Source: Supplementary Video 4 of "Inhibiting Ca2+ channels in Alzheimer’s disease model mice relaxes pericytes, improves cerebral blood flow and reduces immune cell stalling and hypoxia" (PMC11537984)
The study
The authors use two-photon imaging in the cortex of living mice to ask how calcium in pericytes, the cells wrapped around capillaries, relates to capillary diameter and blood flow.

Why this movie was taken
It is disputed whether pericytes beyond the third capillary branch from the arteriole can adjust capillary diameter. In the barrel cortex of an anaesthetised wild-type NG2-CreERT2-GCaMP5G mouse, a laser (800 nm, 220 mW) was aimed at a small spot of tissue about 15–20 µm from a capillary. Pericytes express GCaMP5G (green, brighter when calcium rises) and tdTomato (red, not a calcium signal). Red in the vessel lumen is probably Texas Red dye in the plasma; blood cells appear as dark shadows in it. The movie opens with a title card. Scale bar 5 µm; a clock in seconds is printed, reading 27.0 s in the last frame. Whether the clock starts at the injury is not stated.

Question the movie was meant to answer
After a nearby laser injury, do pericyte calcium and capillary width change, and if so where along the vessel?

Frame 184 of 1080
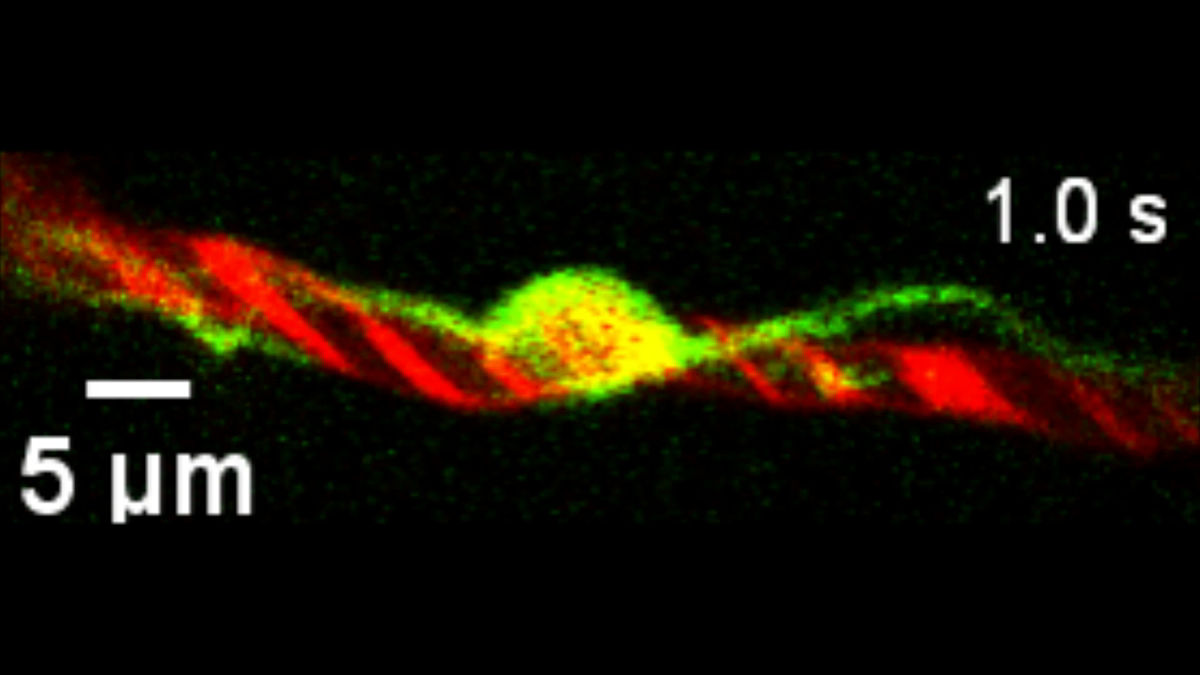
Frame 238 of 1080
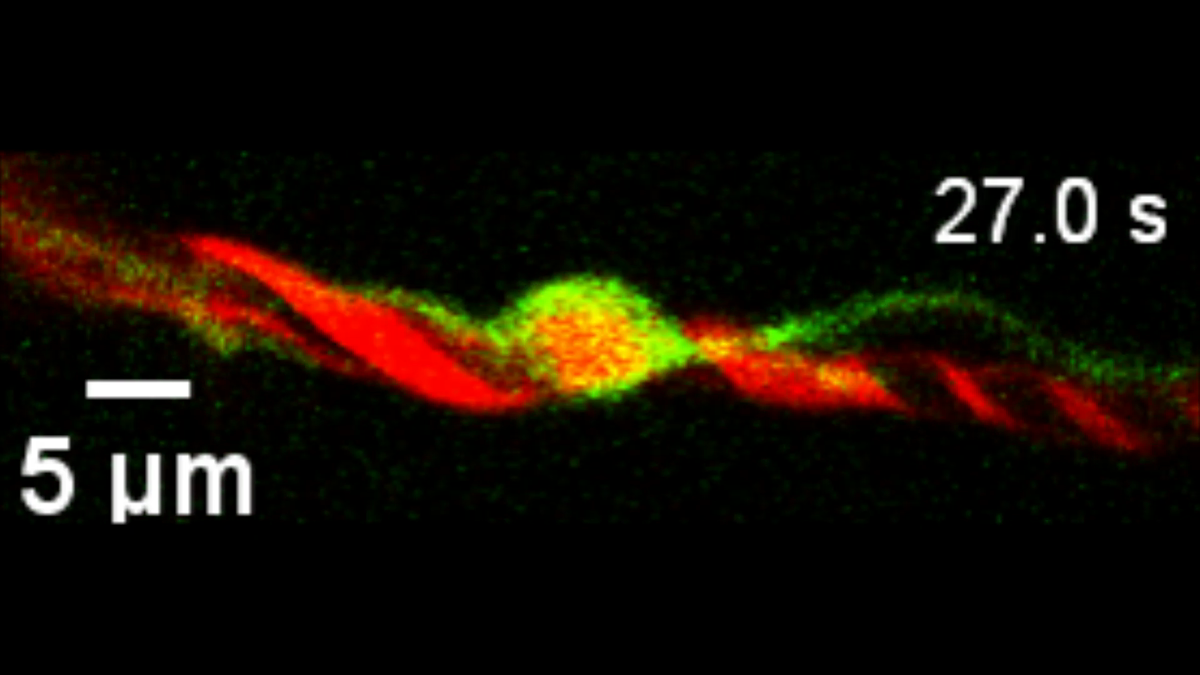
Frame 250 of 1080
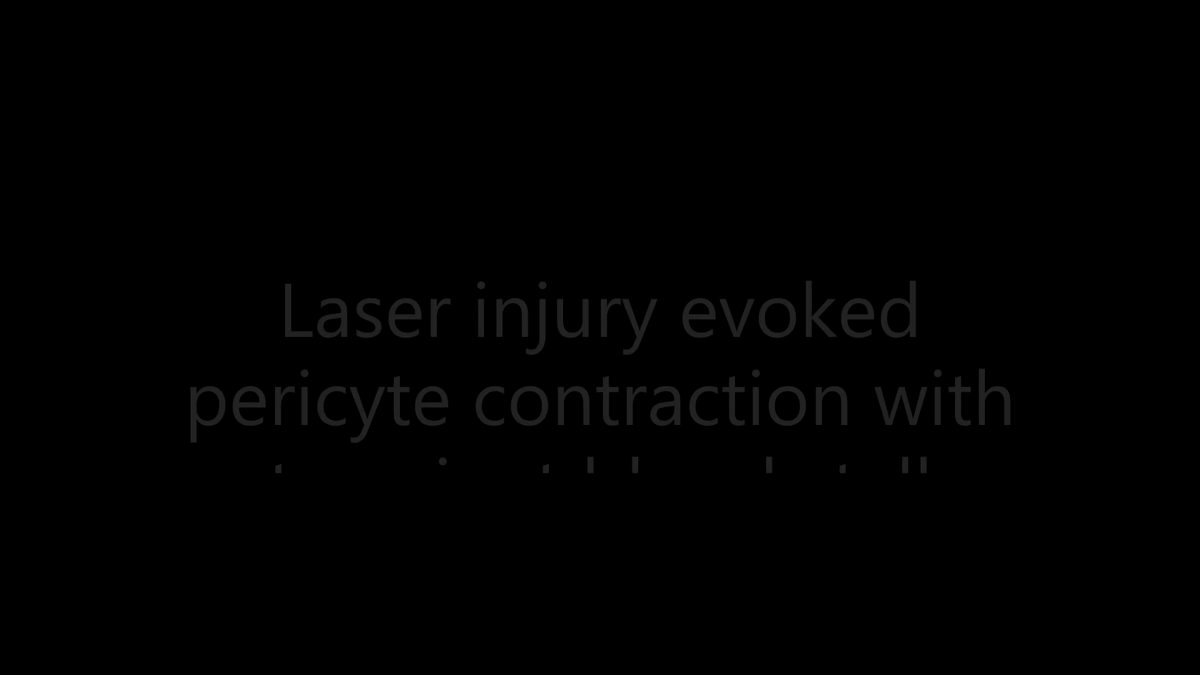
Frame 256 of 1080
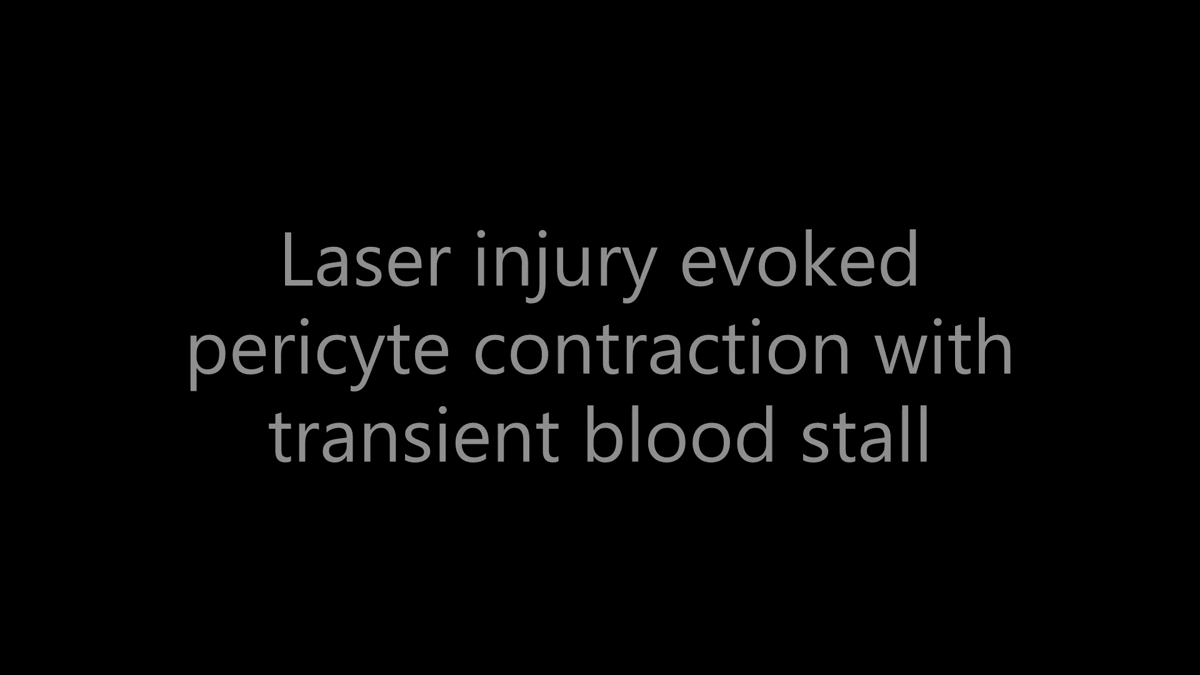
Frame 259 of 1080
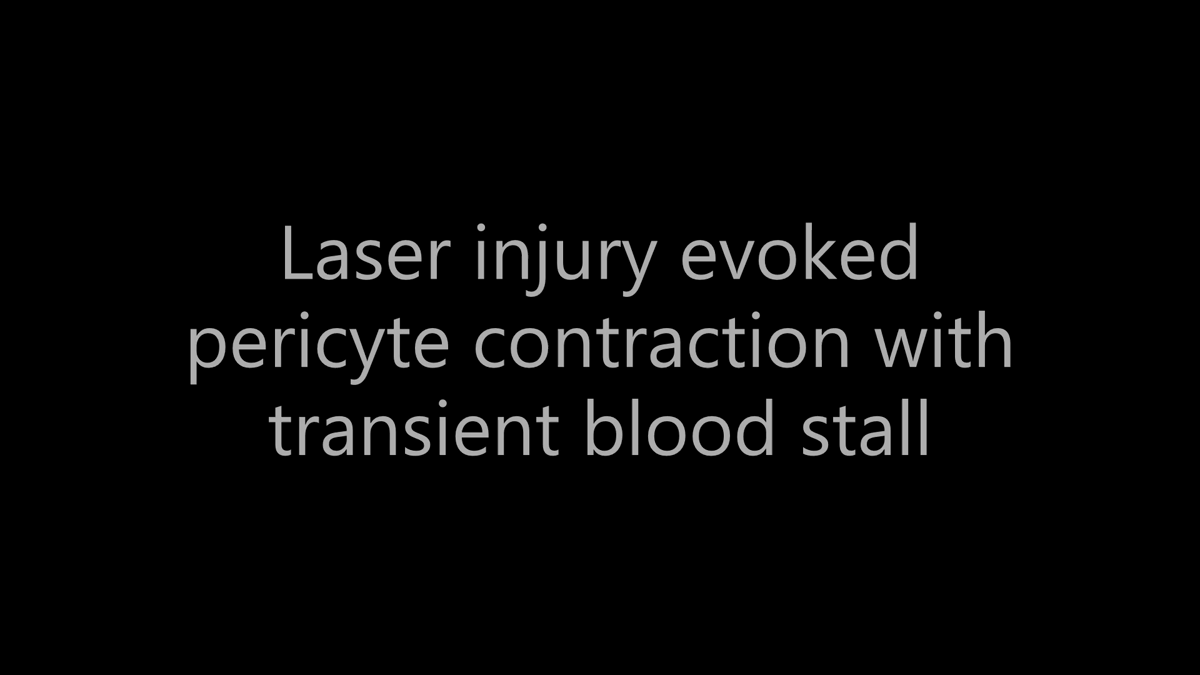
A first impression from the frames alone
A calcium-rich process stays still while the plasma column draws away from it. Seen: the arched process holds nearly the same position at -25, -9, 1, 5, 20 and 27 s. The neighbouring edge of the plasma column retreats, so the dark gap between process and lumen widens. Established: a process that narrows a tube by shortening around it would normally stay against the wall and move with it. Inference: the outer part of this process may not grip this stretch, and the squeeze may come from the short segment crossing the tube next to the soma. Alternatively, the gap may hold thickened endothelium, swollen astrocyte endfeet, a blood-cell-rich lumen margin without dye, or an opened perivascular space. Narrowing may thus be caused by only part of the calcium-rich arbor.

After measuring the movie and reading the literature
A bowed pericyte strand follows narrowing only partly
In one filmed brain capillary that narrowed after a nearby laser injury, a calcium-rich pericyte strand already bowed about 2 µm away from the blood moved inwards only about a third as far as the edge of the plasma, for a reason the film cannot settle.

What fills the gap, and whether the strand pulls, cannot be tested: the movie has one plane and no label for endothelium, nuclei or endfeet. What follows concerns one arch in one cell.

In the first recording a pericyte process leaves the soma, bows away from the blood column and touches down again about 15 µm further on. The first reader saw it as still while the plasma drew away. Measurement supports a weaker version. The dark lens under the arch is not opened by the injury: process-to-plasma distance is already 1.8 µm in both baseline halves. Afterwards it is 2.6 µm, and single frames before and after do not overlap. The plasma edge retreats 1.25 µm; the crest follows by 0.45 µm and creeps on. The two ends move about 1.0 and 0.65 µm. Arch length in the plane does not fall (15.6 to 15.9-16.0 µm), although green at the crest roughly triples. No plasma enters the gap in any frame.

Several measurements count against a tidy reading. Separation also grows outside the lens, at x=820 and x=1100-1140, where little or none existed. In recording 3 a process without an arch moves 1.1-1.3 µm while the red edge moves about 2.2 µm; from overlapping the edge it comes to lie 0.6-0.7 µm outside. Overlap of process tdTomato with dye may produce part of this. The left process of recording 1 follows its edge almost fully. So partial lag is not clearly confined to the arch; a pre-existing dark lens is (1 of 3 recordings). Process tdTomato is kept at x=940 but halves at x=860, so a local depth change remains possible. Video 5 has no constriction and no comparable strand, so it tests little.

My leading inference, at about 0.35, is an unlabelled body under the arch, such as an endothelial nucleus. Nuclei can protrude into the lumen, and each of three reconstructed human capillary sections held one. The non-arch widening speaks against this as the whole cause. Depth and overlap effects are nearly as likely (0.3), then a loop partly off the wall (0.2), then swelling of endfoot or wall (0.12).

That only part of the arbor squeezes is plausible but already expected: the paper places constriction at somata with circumferential processes, and earlier work found none significant 10-20 µm away. Figure 3e prints this cell with the arch visible and unremarked. What remains new among the papers I opened is a process-to-plasma distance measured through a constriction, in one arch. A z-stack with an endothelial or nuclear label would settle it.

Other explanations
1) Geometry and optics: process and lumen edge at different depths, lumen shift or twist, and tdTomato merging with dye before injury so that the edge seems to retreat more. For: explains the separation at non-arch sites and in recording 3; tdTomato falls at x=860; lumen dims to the right. Against: tdTomato kept at x=940; baseline gap there is clear of overlap; lower edge nearly fixed. About 0.3. 2) Process partly off the wall (loop) and not gripping. For: gap pre-exists, no shortening seen. Against: both ends rejoin the same vessel and move with it; described bridges link different capillaries (PMC12321763). About 0.2. 3) Swollen endfoot, thickened wall or new perivascular space. For: would act along the whole stretch; the plasma edge creeps on for about 20 s (only 12 of 27 px in the first frame). Against: most of the gap precedes injury; about two-thirds of the widening is present in the first frame after it. About 0.12. 4) Blood cells filling a dye-free margin. Against: maximum over all frames shows no plasma in the gap, also before injury. About 0.03.

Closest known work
Nearest: PMC11537984 (source, opened by keyword and figures): same cell, same constriction; left over is the process-to-plasma distance. PMC9057602 (opened, passages): endothelin constricts at pericyte somata, not significantly at 10-20 µm where processes run lengthwise; same unequal squeeze, but slices and no process-wall separation. PMC10503221 (opened, passages): mouse cortex EM of wall thickness and lumen, says nuclei can protrude into the lumen; static, nuclei excluded from measurement. PMC13201225 (opened, passages): human EM, pericyte and endothelium generally separated by thin basement membrane, one endothelial nucleus in each of 3 sections of 30-34 µm (one partly incomplete); static. PMC12321763 (opened, passages): review of detached processes bridging capillaries; not a loop on one vessel. PMC7201096, PMC11406265: search hits, not opened.

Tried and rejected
Whole-frame drift (regions move differently). Blood-cell shadows (90th-percentile and maximum projections keep the gap). Repeated frames (none within the imaging clips). Loss of focus: rejected only at x=940, not at x=860. My own argument that the lens thickens as incompressible wall (x1.5) is withdrawn: it assumed a 0.4 µm half-width and cannot make separation where none existed. A check returned nothing and was redone (23); recording 3 profiles failed in a check and were redone (36), where one late lower-right edge and the late left-branch peak were unreliable. Recording 2 neck has no usable lumen edge during the stall.

